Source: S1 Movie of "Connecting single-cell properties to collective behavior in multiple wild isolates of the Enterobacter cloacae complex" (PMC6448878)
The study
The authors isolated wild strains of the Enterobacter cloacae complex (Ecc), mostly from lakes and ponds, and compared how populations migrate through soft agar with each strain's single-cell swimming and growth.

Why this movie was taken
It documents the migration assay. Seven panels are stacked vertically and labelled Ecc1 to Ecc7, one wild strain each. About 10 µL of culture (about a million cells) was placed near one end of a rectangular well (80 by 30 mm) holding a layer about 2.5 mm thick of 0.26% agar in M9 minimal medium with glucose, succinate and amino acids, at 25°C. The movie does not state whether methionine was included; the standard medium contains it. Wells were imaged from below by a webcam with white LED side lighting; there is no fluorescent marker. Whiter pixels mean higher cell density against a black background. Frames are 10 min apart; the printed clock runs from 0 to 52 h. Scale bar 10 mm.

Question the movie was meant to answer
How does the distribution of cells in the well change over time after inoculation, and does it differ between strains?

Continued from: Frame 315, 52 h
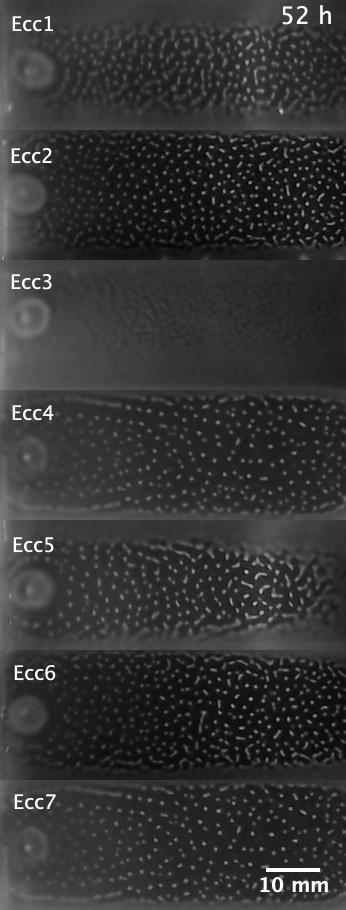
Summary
Each population grows where it was inoculated, then sends motile cells through the agar, probably up attractant gradients that its own consumption creates. Colonies became detectable between about 3 and 8 h and stayed roughly 6 to 7 mm wide. From about 8 to 10 h dilute cells spread out as a haze, 15 to 20 mm from the discs by 16 h. Dense rings then detached at about 17.5 h in Ecc1, 19 to 19.5 h in Ecc2, Ecc4, Ecc5 and Ecc6, and 21 h in Ecc3. The side walls turned the rings into nearly straight bands that travelled at about 2 to 4 mm/h, several hours behind the haze, and left view between about 34 and 39 h. They stayed thin throughout, consistent with gradient climbing keeping cells together.

From about 29 to 30 h, the cells behind the bands gathered into lines and spots. This patterning spread down the wells, while individual clumps stayed nearly still. By 52 h many lines in Ecc2 and Ecc6 had resolved into spots, Ecc4 was spotted, Ecc5 was still extending and Ecc3 was only faintly textured. Secreted attractant is a plausible cause of clumping, but the movie does not test it.

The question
The cell distribution changes from a compact colony with a dilute halo (16 h) to a colony, a travelling band and dilute cells ahead of it (30 h), then to a stationary pattern of clumps (46 and 52 h). The movie answers this part clearly. At 30 h Ecc1's band leads, about 43 mm from its colony centre, while Ecc3 and Ecc6 lag near 27 to 28 mm. At 46 h clumping ranges from strong in Ecc2 to weak in Ecc3.

Whether strains differ is answered only partly: each has one well, lighting is uneven, and brightness is not calibrated. Ecc7 reproduces Ecc4's specks and pattern throughout, so it appears to be a duplicate panel, leaving six distinguishable strains.

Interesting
First, dilute cells precede the dense band by about 4 to 8 h at each place, and brightness just ahead of the band nearly equals that behind, so the band is a crest on an existing population. The two may follow different attractants. I am confident of the haze's advance, less of its density because glare contributes, and unsure of the cause. Test by sampling cell counts ahead of the band and omitting single amino acids.

Second, cells clump hours after the band passes, with dark gaps opening and lines breaking into spots. The delay differs: 10 to 11 h in Ecc1 and Ecc5, shrinking with distance to about 7 h in Ecc2 and Ecc6 and 4 h in Ecc4, and longer near Ecc6's walls. Local density, food or oxygen may set it. Spots barely moved, unlike those in mixed cultures of the Ecc1 isolate, where many migrated and about a third merged, and which formed on glucose without added succinate (PMC8759663). I am confident of the gathering, moderately of a secreted attractant. Test by measuring and flooding candidate attractants such as aspartate, deleting the receptor or cheA, and using oxygen sensors and wider wells.

Third, Ecc3 is visible early and its dilute cells spread on time, yet its band launches last, accelerates from about 2 to 3.5 mm/h, and its cells barely clump. Migration and aggregation may depend on different traits. Confidence is moderate because lighting weakens its contrast. Test with replicate wells, cell counts, and tracking and re-inoculating cells sampled from the band.

